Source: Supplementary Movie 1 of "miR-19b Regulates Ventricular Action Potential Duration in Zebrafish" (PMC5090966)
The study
The authors ask what the microRNA miR-19 does in the heart. They inject one-cell zebrafish embryos with morpholinos that block processing of miR-19 and compare heart function with that of control-injected embryos.

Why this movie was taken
Movies 1 and 2 are cited together for the first test, in which a morpholino against all four miR-19 isoforms (MO19) is used. The caption does not say which embryo is shown; from the order it is probably the control-injected embryo, with MO19 in Movie 2, but this is not certain. The corresponding still images are lateral brightfield views at 48 hours post-fertilisation, so the age is probably the same. Single panel, transmitted light in greyscale, no fluorescent marker. Embryos were mounted in methylcellulose for imaging. The file has 257 frames; the frame interval is not stated and no clock is printed. Scale bar 0.2 mm.

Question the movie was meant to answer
How does the heart of this embryo beat (rate, regularity, strength of ventricular contraction), and what do the heart region and blood flow into it look like?

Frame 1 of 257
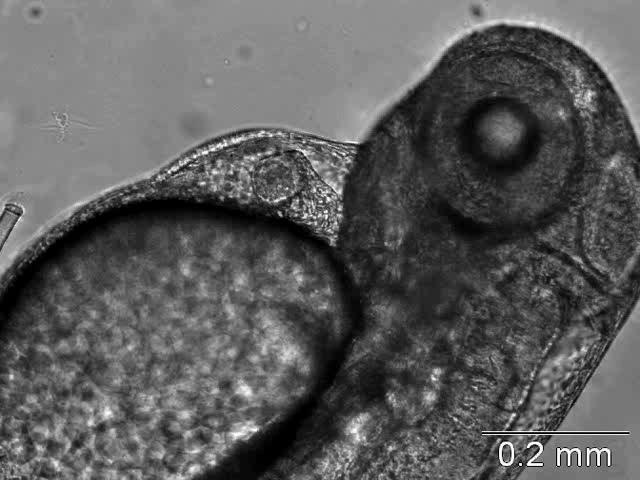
The system is an embryonic zebrafish heart, probably about 48 hours old, pumping blood while its tube finishes looping into two chambers. Blood returning across the yolk, largely through the common cardinal veins, enters the sinus venosus, then the atrium, ventricle and outflow tract. In fish of this age, pacemaker cells at the venous end start each beat. The impulse spreads between coupled cardiomyocytes, slows at the atrioventricular canal and then excites the ventricle, so the chambers contract in sequence; calcium release drives shortening of the thin muscle wall. Blocking miR-19 processing tests whether this microRNA is needed to build or run that pump. Because oxygen can still diffuse into so small an embryo, even a failing heart can be watched.

Here the heart lies in its normal place, between yolk and head under the eye. A rounded, thin-walled profile about 0.06–0.07 mm across is probably the ventricle in optical section, its grainy interior consistent with blood cells. The granular zone toward the yolk is probably inflow blood and atrium, though their borders are unclear. The pericardium bulges only gently, with no large clear fluid space suggesting oedema. One frame cannot reveal cardiac phase, rhythm or flow.

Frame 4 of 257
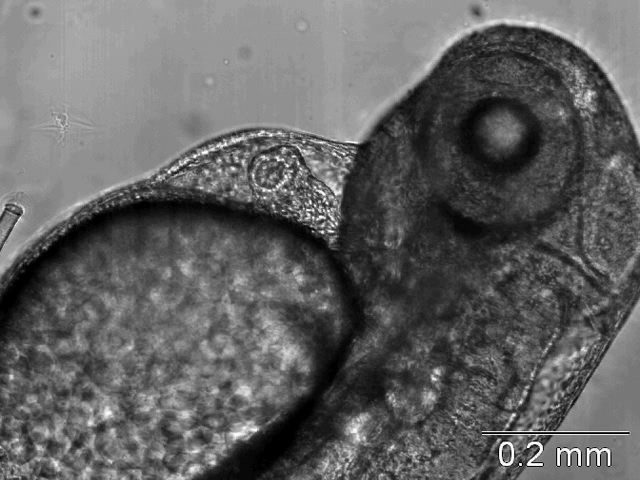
The heart passes from filling into its squeeze. In the first interval the probable ventricle is still taking in blood: its outer border moves out a little, and fine grains, probably blood cells, crowd the band between it and the head–yolk corner. Over the next two intervals its head-side wall pulls in by about 0.01 mm, marking the start of contraction, while the border facing the yolk edge still bulges slightly outward. Blood displaced inside the chamber or a twist of the looped tube could cause that bulge.

Meanwhile a distinct inner contour closes from nearly 0.07 to about 0.035 mm in frame 3, then eases to about 0.045 mm. It is probably endocardium, with muscle and compressible cardiac jelly outside it. The ring could be a cut near the atrioventricular canal, so its identity as ventricle stays tentative.

Grain along the outer yolk edge, probably blood in the common cardinal vein, drifts toward the heart at roughly 0.005 mm per frame. The head stays still, so the heart moves by itself. Beat rate and regularity need full cycles.

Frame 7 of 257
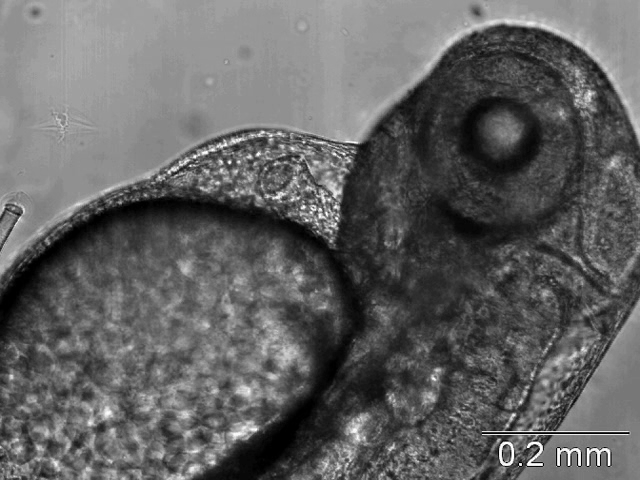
The heart tube is carrying its squeeze further while blood refills its venous side. The outer border of the ring facing the yolk edge, until now still bulging, draws in steadily, most of all in the last interval, leaving an oblique oval nearer the head. The space it vacates fills with coarse grains, probably blood cells in an expanding atrium. The restless fine grain in the band toward the head–yolk corner begins to subside, as expected if that band is ventricle giving up its blood. In embryonic fish hearts the chambers work reciprocally, and the atrium fills while the ventricle empties, so this fits ventricular systole, though twisting of the tube out of focus could produce part of it.

The inner contour loosens and then fades as the outer one closes on it.

Venous return can be read here. Fine mottling streams across the yolk away from the body side at about 0.013 mm per frame, and grain along the outer yolk edge runs on toward the heart at about 0.006 mm per frame. This is the course expected of the common cardinal vein. Coarser patches of yolk stay put.

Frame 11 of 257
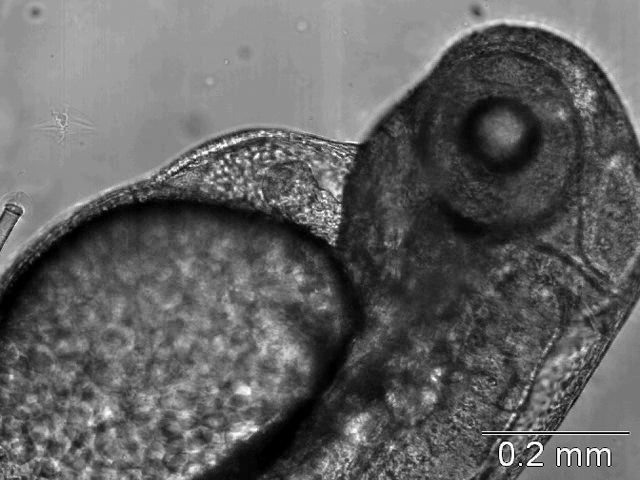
The heart reaches the end of its ventricular squeeze, and the atrium begins the next one. The probable ventricle closes to an oval about 0.05 mm across in frames 8 to 10, and the band toward the head–yolk corner becomes almost still, as though little blood is left moving in it. Only at the end of the interval do the ring's edges blur and a faint wider contour show on the venous side, so refilling has barely started. In heart muscle this turn comes when calcium is pumped back into stores and out of the cell, so cross-bridges release and the wall can yield.

The far wall of the probable atrium, steady until now, starts moving toward the ring around frame 10 and is well in by frame 11, while the coarse grains inside brighten and bunch. That is an atrial contraction starting before the ventricle widens, the order expected when the impulse spreads from the venous end.

Grain at the outer yolk edge still runs toward the heart but slows through the interval, as if the squeezing atrium no longer accepts blood freely. One full beat has not yet been seen.

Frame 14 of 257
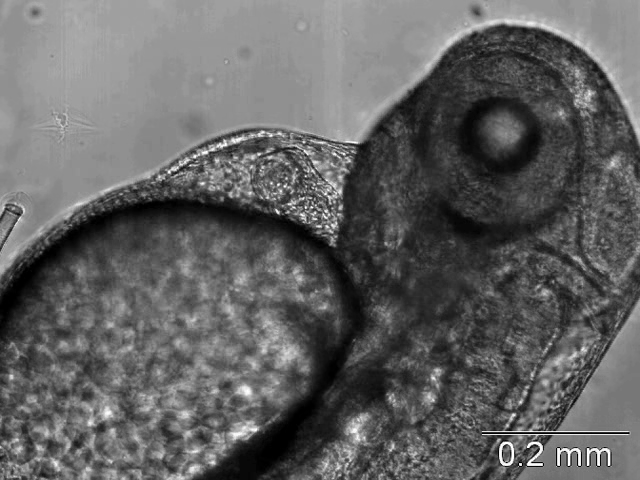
The atrium empties and the ventricle fills. The far atrial wall finishes moving toward the ring by about frame 12, a shift of nearly 0.02 mm, then springs back. The coarse grains bunch next to the ring and then thin, leaving a smoother strip beneath the pericardial roof. As this happens, the probable ventricle widens abruptly: within two to three frames its borders move outward on both the venous and head sides to give a broad profile 0.07–0.08 mm across, and the band toward the head–yolk corner fills with moving grain. Grain at the outer yolk edge nearly halts, to under a third of its fastest speed.

Together these changes show an atrial squeeze driving ventricular filling, in keeping with flow measured in zebrafish embryos, where atrial systole produces the forward flow through the canal (PMC3751826). They also strengthen the reading of ring and band as ventricle, although no cell can be followed across the canal.

The double wall now returning most resembles frames 1 and 2, so one beat lasts about 12–13 frames. Regularity needs more cycles.

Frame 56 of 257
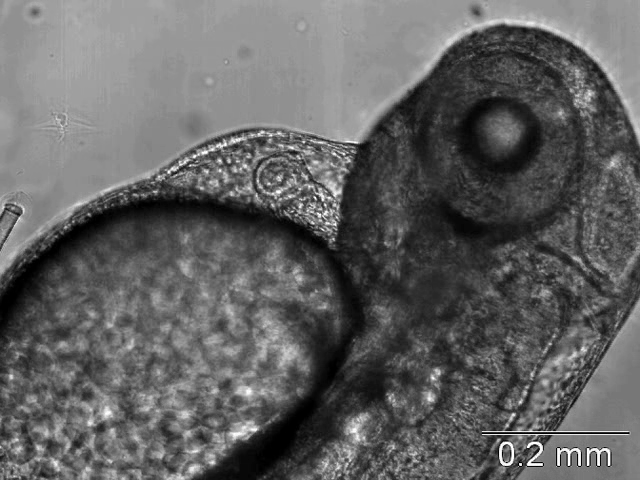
The heart keeps the same beat, with no sign of weakening. The sequence seen earlier recurs: the atrium's far wall jerks inward, the probable ventricle widens within about three frames to a broad ring with a double wall, and it then draws in over about six frames to a small oval near the head. Coarse grains, probably blood, gather on the yolk side while the ring is small and thin as it widens, which supports alternating filling of the two chambers. Frame 56 falls partway through a squeeze.

Matching states recur every 12 or 13 frames, and each of the intervening beats has one atrial jerk followed by one ventricular widening. This fits regular pacemaker firing with one ventricular response per beat.

Blood continues to stream across the yolk away from the body side and then along the outer yolk edge to the heart, fastest during the ventricular squeeze and slowest during the atrial one. The pericardium shows no new swelling, so there is no sign of fluid building up behind a failing pump.

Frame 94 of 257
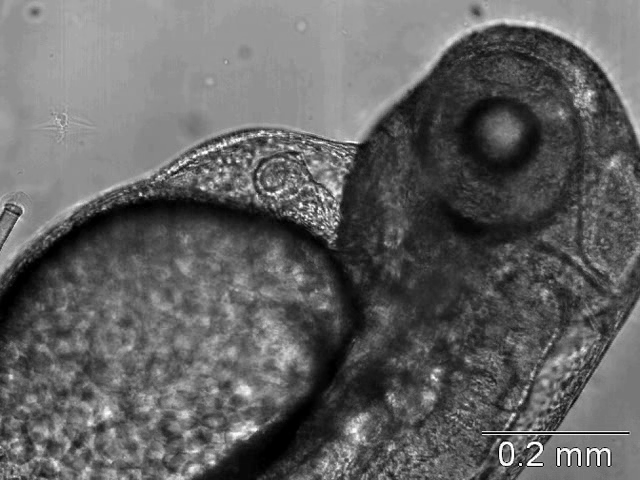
The heart is still driving one steady beat after another, with pacemaker and ventricle in step and no loss of strength. Three beats on, the probable ventricle is back in almost the same partly contracted state, a double wall about as wide as before around a similar lumen. Successive atrial squeezes come 12 or 13 frames apart, so any drift is within the one-frame sampling error.

The cycle is asymmetric. The ring takes about six frames to draw in to a small oval and stays small for two or three, but it regains its breadth in only about three. The quick widening comes at the end of the atrial squeeze, so it probably reflects blood driven in by the atrium rather than slow passive relaxation, though the tube's twisting could contribute. The inner contour is tightest around bright grains, probably blood cells, just as the broad ring begins to contract.

Coarse grains again gather on the yolk side while the ring is small, and blood keeps streaming over the yolk toward the heart. The pericardium has not swollen.

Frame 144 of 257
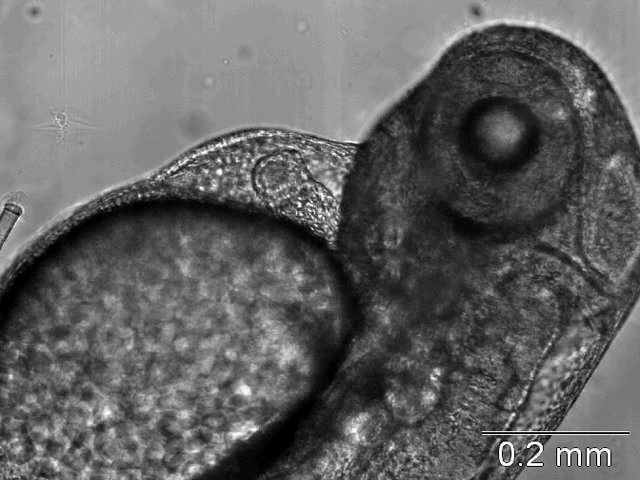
The heart is still beating steadily and strongly, about four beats after the last note. Its muscle again squeezes the ring from a broad double wall to a small oblique oval over about six frames, and after two or three frames at that size atrial filling restores the broad outline in about three. The atrial wall moves as far inward as in early beats and the ring's head-side wall pulls in by the same amount, so contraction shows no obvious fatigue. Beats 12 or 13 frames apart, and 50 frames over four of them, keep the period near 12.6 frames, which argues against progressive slowing or lasting conduction block. Without a frame interval, this cannot be converted to beats per minute.

The inner contour is fainter now than at frame 94, probably because this is a slightly different moment of the squeeze. The outer wall continues into the band toward the head–yolk corner, whose grain becomes restless as the ring widens and quiet as it shrinks. Ring and band are therefore probably one chamber, and the ring's width would not measure whole-ventricle output. The pericardium remains unswollen.

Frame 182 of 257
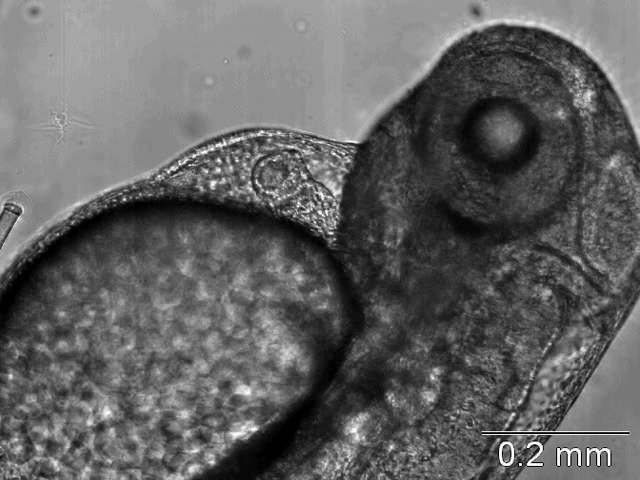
The heart keeps its rhythm and its strength: three beats later, the probable ventricle returns to nearly the same broad double wall as at frame 144. Those 38 frames extend the similar phases since frame 56 to about ten beats averaging 12.6 frames, with no measurable slowing. This fits a stable pacemaker and reliable conduction. Refilling also holds up: coarse grains, probably blood, bunch on the venous side as the atrium squeezes, and the small oval then widens within about three frames.

Within this beat, the inner contour is tightest around bright grains about two frames ago, when the border facing the yolk edge has moved furthest out and the head-side wall is already starting in. It looks looser now, although the ring has yet to shrink to its oval. A simple concentric squeeze should not loosen it so early. The atrioventricular canal may be pinching shut as ventricular contraction begins, or the looping tube may be carrying a narrower region through focus; the movie cannot separate these. The pericardium remains unswollen, and blood still streams over the yolk and along its outer edge toward the heart.

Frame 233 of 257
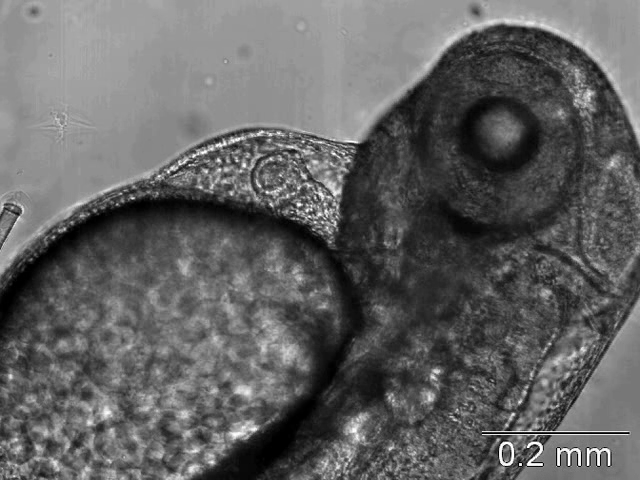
The heart keeps beating regularly and strongly: four more beats return the probable ventricle to nearly the same broad double wall and narrowed inner contour. These 51 frames bring the similar phases since frame 56 to about fourteen beats averaging 12.6 frames. Each beat in this stretch has its own atrial squeeze, 12 or 13 frames from the last, so the pacemaker and conduction show no measurable slowing and no dropped beat.

Within the latest beat, the muscle draws the ring down to a small oval over about six frames, and it regains a broad outline within about three once the atrium squeezes. Coarse grains, probably blood, gather on the venous side while the ring is small and thin as it broadens, again fitting alternate atrial and ventricular filling. The inner contour tightens and then loosens early in the squeeze, as at frame 182, so whatever closes or twists there does so repeatably.

Blood still reaches the heart along the outer yolk edge, and the pericardium remains unswollen. This vigorous, apparently oedema-free heart would suit a control embryo, but cannot by itself establish which injection it received.

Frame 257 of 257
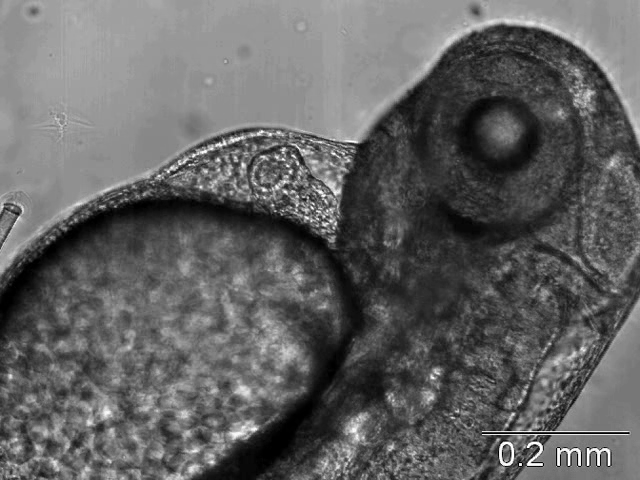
The heart completes almost two more beats and is just into its next squeeze as the recording ends: the head-side wall of the probable ventricle has already pulled in, while the border facing the yolk edge is still broad. The present double wall, with its tight inner contour around bright grains, nearly repeats the state 13 frames ago. It falls slightly earlier in the beat than frame 233, whose match came 13 frames later. The atrium squeezes twice in this interval, bringing the total to twenty regular atrial beats, each answered by the ventricle.

In the latest beat, the muscle draws the ring down to a small oval within about five frames. The ring stays small for two or three frames while the atrial wall jerks inward, then regains its breadth in about three. As it widens, fine grains, probably blood cells, also crowd the band toward the head–yolk corner, which supports ring and band being parts of one chamber, probably the ventricle.

With no pericardial swelling, this heart shows regular, sustained contraction and continuing venous return over the yolk. Ejected volume and absolute rate remain unmeasured, and the injection remains unconfirmed.

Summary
This embryonic heart works as a looped muscle tube whose two chambers contract in turn. Blood streams across the yolk away from the body side, then along the outer yolk edge into the venous end, the course expected of the common cardinal vein. Within a beat, the far wall of the probable atrium moves inward by nearly 0.02 mm (frames 10–12), and the probable ventricle then widens within about three frames to a broad double-walled ring (frames 12–14). From there it draws in over about six frames to a small oval (as in frames 3–9) and stays small for two or three. Inflow at the yolk edge runs fastest, about 0.006 mm per frame, during the ventricular squeeze, and falls to less than a third of that as the atrial squeeze ends and the ventricle fills. Twenty successive atrial beats from frame 1 to 257, each followed by one ventricular widening, last about 12.6 frames each, with similar wall excursion and none missed. The heart neither slowed nor visibly weakened, and the pericardium did not swell.

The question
The movie answers most of it. Regularity is clear: every beat is resolved, with spacing steady to within about a frame and one ventricular response per atrial beat. The absolute rate cannot be given without a frame interval. Contraction looks vigorous and sustained (frames 4–9, 94, 144, 233), but ejection is unmeasured because the ring is probably only one part of the ventricle, continuous with the band toward the head–yolk corner, and the tube twists through focus. The heart region looks normal, with no obvious oedema in frames 1–257, and blood flow into the heart is continuous and rises and falls with each beat. No single cell was followed from atrium to ventricle. The companion Supplementary Movie 2 shows an embryo with a swollen pericardium and a cycle of about 21 frames; if both were filmed at the same frame rate, its heart is about 40% slower. That contrast supports this one being the control, but does not prove which injection it received.

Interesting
First, the inner contour closes to about 0.035 mm just as the head-side wall starts in, then loosens before the ring has shrunk (frames 2–6, 180–182). The atrioventricular canal may be pinching shut, twisting may carry a narrow region through focus, or cardiac jelly may be squeezed. I am confident of the sequence, but not of its cause. Fast light-sheet imaging with myocardial and endocardial reporters would separate them.

Second, the ventricle widens about twice as fast as it draws in, and the widening comes at the end of the atrial squeeze. The atrium therefore probably drives most of the filling, in keeping with flow measured in other zebrafish embryos (PMC3751826). The asymmetry is fairly certain; the mechanism is likely but not proven. Pacing or silencing the atrium alone while tracking ventricular width would test it.

Third, beat spacing varies by no more than about a frame. This could mean a pacemaker with little nervous modulation; in medaka, embryos before hatching showed no heart-rate variability, which appeared as the fish grew (PMC9803310). I have low confidence, since sampling is coarse and the recording short. Longer, faster recordings with atropine or propranolol, compared with older larvae, would test it.

